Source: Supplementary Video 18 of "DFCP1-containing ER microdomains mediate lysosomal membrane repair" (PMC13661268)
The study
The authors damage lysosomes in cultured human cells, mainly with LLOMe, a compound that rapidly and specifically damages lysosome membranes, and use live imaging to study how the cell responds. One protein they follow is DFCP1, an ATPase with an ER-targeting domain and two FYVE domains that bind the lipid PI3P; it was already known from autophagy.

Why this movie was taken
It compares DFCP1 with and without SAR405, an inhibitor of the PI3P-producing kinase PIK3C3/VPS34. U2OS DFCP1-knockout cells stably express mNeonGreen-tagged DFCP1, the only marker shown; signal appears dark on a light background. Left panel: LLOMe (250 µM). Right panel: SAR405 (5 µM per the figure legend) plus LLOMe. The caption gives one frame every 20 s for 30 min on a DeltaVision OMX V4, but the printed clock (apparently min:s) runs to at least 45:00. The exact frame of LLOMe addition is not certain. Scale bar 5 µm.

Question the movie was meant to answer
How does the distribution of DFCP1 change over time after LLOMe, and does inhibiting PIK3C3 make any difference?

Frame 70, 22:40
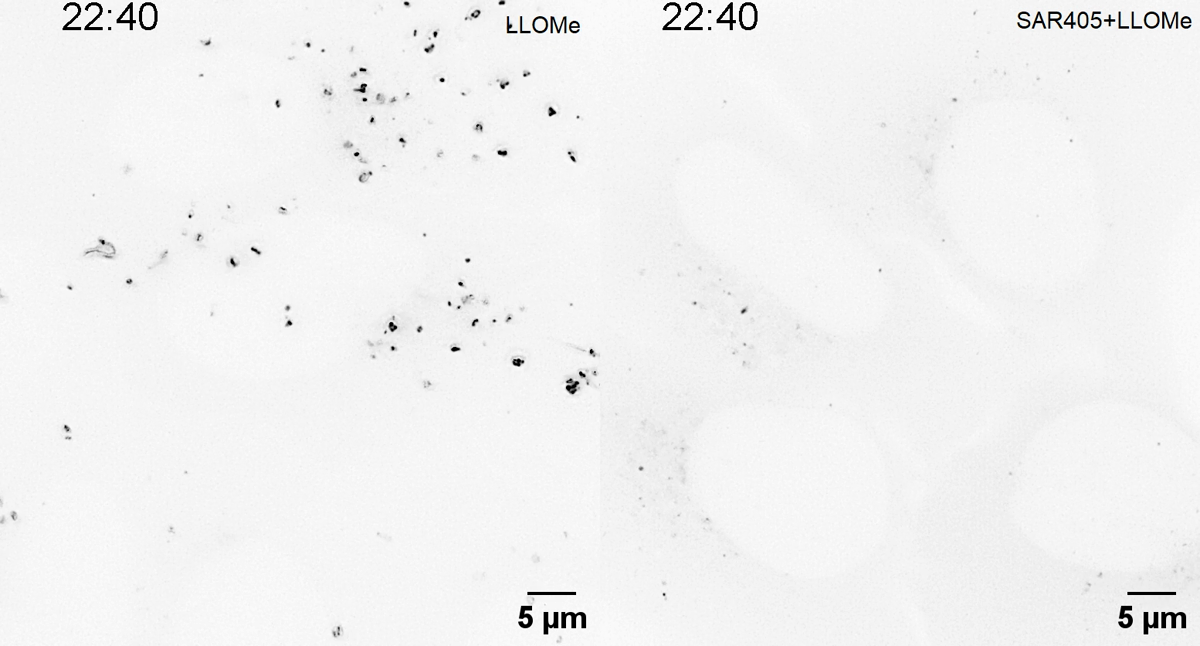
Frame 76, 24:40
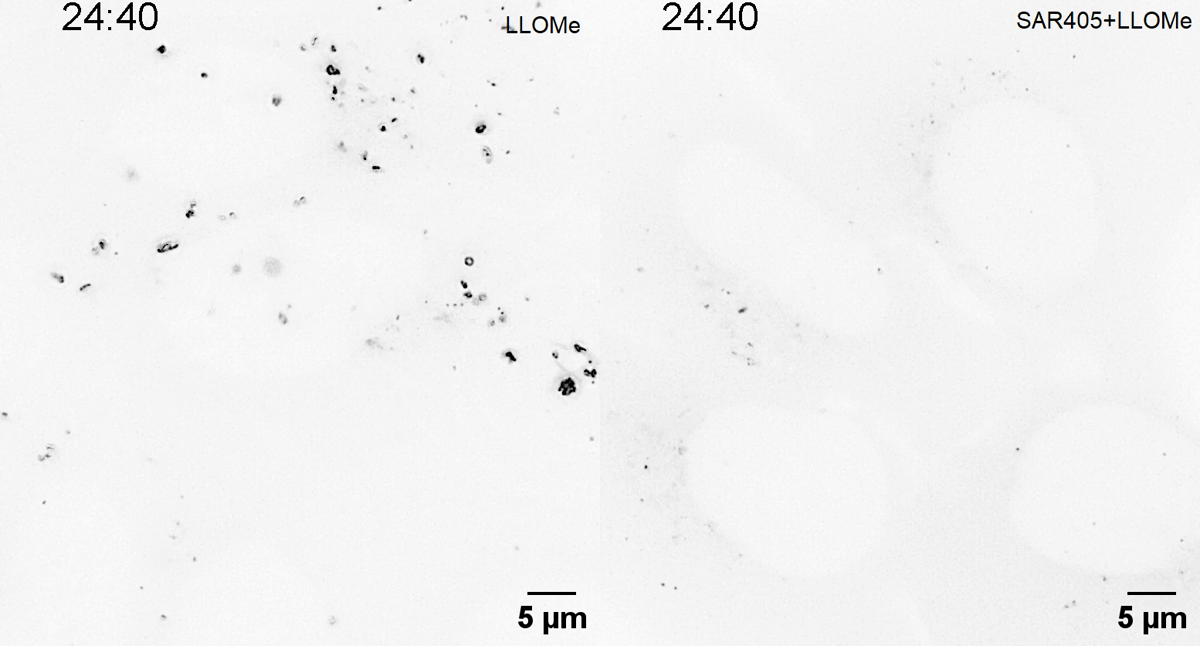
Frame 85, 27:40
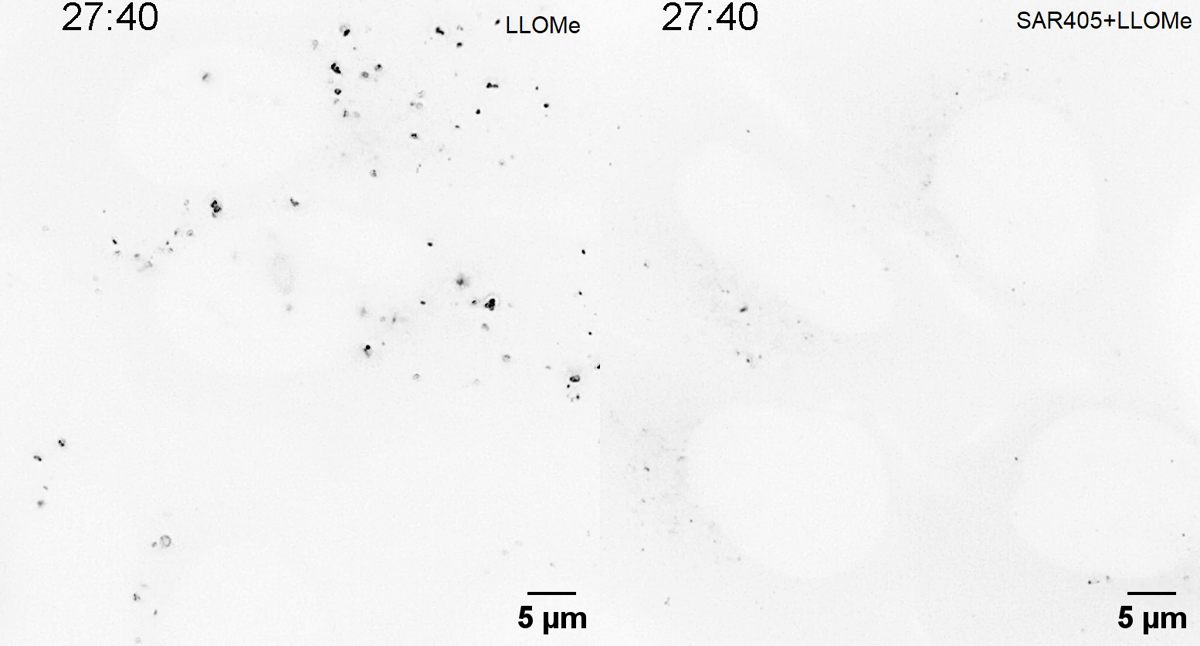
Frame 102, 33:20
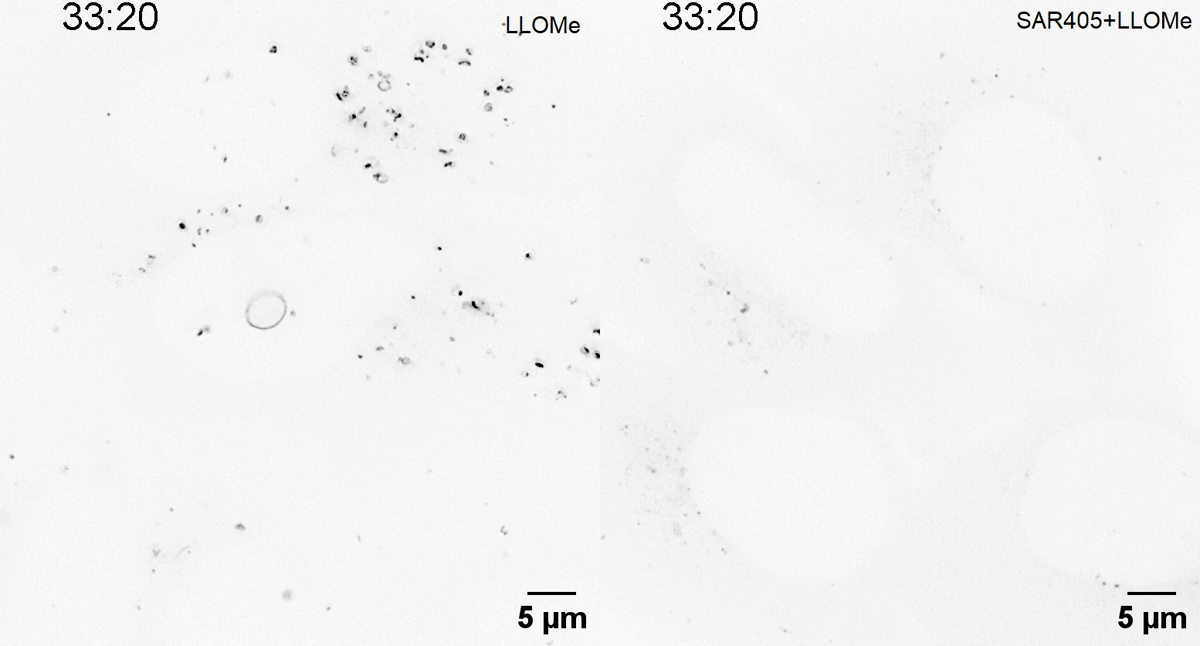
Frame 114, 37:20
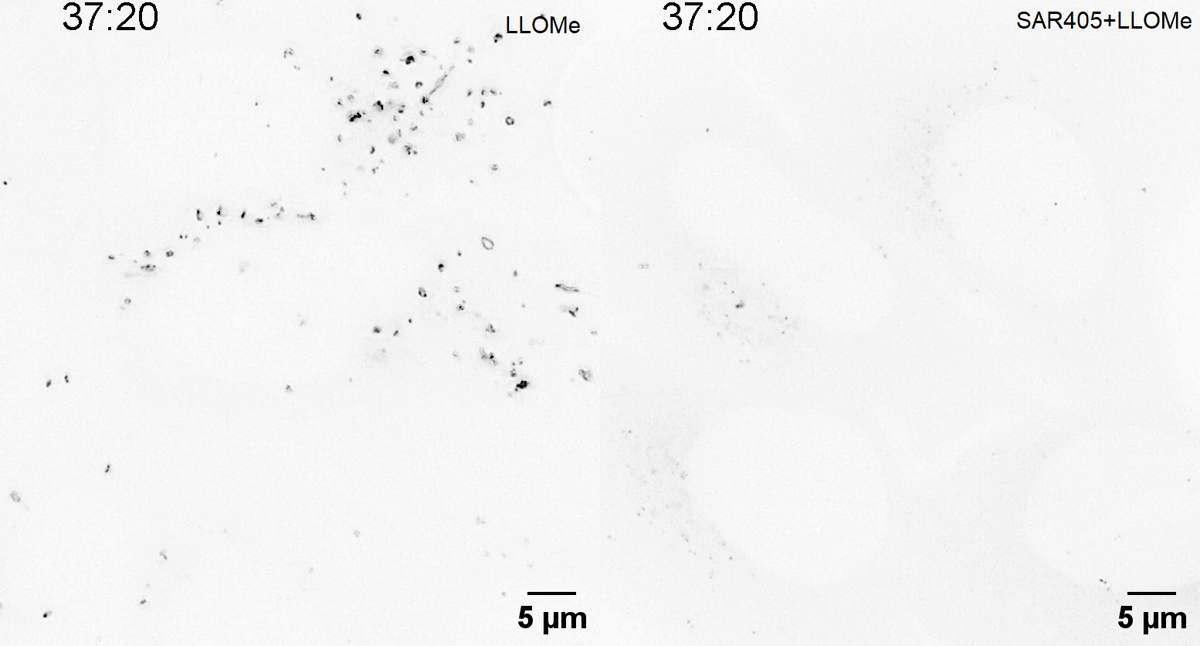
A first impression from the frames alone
One large, thin-walled DFCP1 ring grows for about nine minutes, turns angular and collapses within about a minute. DFCP1 first marks a short bar and a pale disc about 2 µm across (about 23:40-24:40). The disc becomes an oval ring by 28:00, is sharp by 30:40 and rounds to about 4 µm by 33:20. It drifts a few µm during growth. It is angular at 34:20, a small crescent at 34:40, and gone by 35:20. Its wall is thin and even, unlike the thick, lobed small rings. Omegasomes are normally about 1 µm and do not grow for this long. The sharp corners during shrinkage suggest a membrane losing volume faster than area, or one held at a few attachment points. Candidates are a swollen endolysosome that ruptures or empties, a macropinosome-like vacuole carrying PI3P, or ER wrapped around either. Part of the early growth may be the structure entering the focal plane.

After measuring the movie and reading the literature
DFCP1-coated rings swell, then crumple or fade
After lysosomes are damaged, a few DFCP1-coated rings grow for minutes (seven seen by eye in three movies); the largest reached about 4 µm and crumpled away in about 100 seconds, while three others faded instead.

Untested first: no large ring carries a lysosome, ER, fluid or rupture marker, no z-stack exists, and no source figure could be viewed. Identity and cause are therefore open.

The ring is real. Over the middle nucleus a DFCP1 dot becomes a bar, a disc opens from its end, and a ring grows from 0.6 to 3.9 µm between f75 and f103, about nine minutes. In this one ring, cross-section area fits a straight line (r² = 0.997). It then falls from 16.5 to 1.6 µm² in four frames, through a box and a crescent. The wall is thin but uneven, and signal jumps at f91-93, so focus adds to apparent growth and early sizes are uncertain. Focus alone would not give a sharp-walled box.

Growth repeats: by eye, 7 rings in 3 movies of full-length DFCP1 with LLOMe, three in the main movie, three in Video 14 and one in Video 15. Only two were traced, 3.9 µm here and 2.5 µm in Video 15. Crumpling at large size was seen once (1 of 7). Three of 7 faded, one of them also narrowing. None was seen in 16 frames of Video 10. The only LLOMe-free panel screened, ML-SI3 alone, gave 0 tracks, as did SAR405 and ML-SI3+LLOMe. The same screen also scored 0 in the ΔER panel, where a ring is visible, so dependence on LLOMe is not established.

Two readings are close. A PI3P-bearing endolysosome that enlarges and then deflates or sheds DFCP1 (45%) fits lumen signal, fading, and the single ΔER ring. An outsized omegasome (38%) fits the expand-then-constrict order known in this kind of cell and the bar-to-ring change beside LAMP1 at small scale, but not the fading or the size. Evidence against the first: corners also appear during growth; 2xFYVE vesicles exist from the first frame and stay stable; label rises with growth in one traced ring and falls in the other.

The paper describes ring-shaped PI3P domains and larger dynamic DFCP1 structures and plots foci; growing micrometre-scale rings were not in the passages read. Nearest opened paper: PMC10329651. What remains new is size, duration and fading after LLOMe. I call it a new case of a known kind, few in number, worth a marked volumetric test.

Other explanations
1. Outsized omegasome around large cargo, about 38%. For: in U2OS DFCP1-KO cells with mNG-DFCP1, omegasomes go from dot to ring and then constrict rapidly, mean life 330 s (PMC10329651); a bar-to-ring change occurs at small scale beside LAMP1 (Video 12); the main ring ends by shrinking. Against: 3.9 µm and about 10 min exceed that mean; 3 of 7 rings fade; the one ΔER ring. 2. Constant-size body passing through focus as the whole account, about 5%. For: the signal jump at f91-93 and blurred early wall. Against: sharp-walled box and crescent at f105-106; Videos 14 and 15 rings grow mostly in focus. No z-stack. 3. Macropinosome or other PI3P vacuole, or ER or nuclear-envelope blister, about 12%: untested. SAR405 cannot decide, since it removes the DFCP1 label itself.

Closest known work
Nearest opened: PMC10329651 (passages). Same: mNG-DFCP1 in U2OS DFCP1-KO cells, dot, expanding ring, rapid constriction. Differs: starvation, mean life 330 s; ATPase mutants stall near 0.8 µm. Left as new: after LLOMe, rings up to 2-4 µm growing for about 10 min, some ending by fading. PMC13661268 (source, opened in passages): ring-shaped PI3P and larger dynamic DFCP1 structures after LLOMe. Not opened, abstract or opening only: PMC9562894 (omegasomes grow, shrink and vanish), PMC12871838 (LLOMe amyloid ruptures lysosomes), PMC8610251 (enlarged lysosomes on PIKfyve block). Six searches found no match; they cover only open PubMed Central titles and abstracts.

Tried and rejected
First automatic ring screen gave no output. The second finds the main ring but misses most of the Video 14 ring of a check and all of the ΔER ring of a check, so its zeros are weak. Focus as the whole account: rejected for collapse, not for early size. Video 15 diameter at f92 failed, and from f108 in the main movie the segmentation picks another object; neither used. Corrected from my first version: one Video 14 ring is about 1.7, not 2 µm; one fading ring also narrows; collapse is seen at large size in only 1 ring; a remark about search success rates had no basis and is removed.

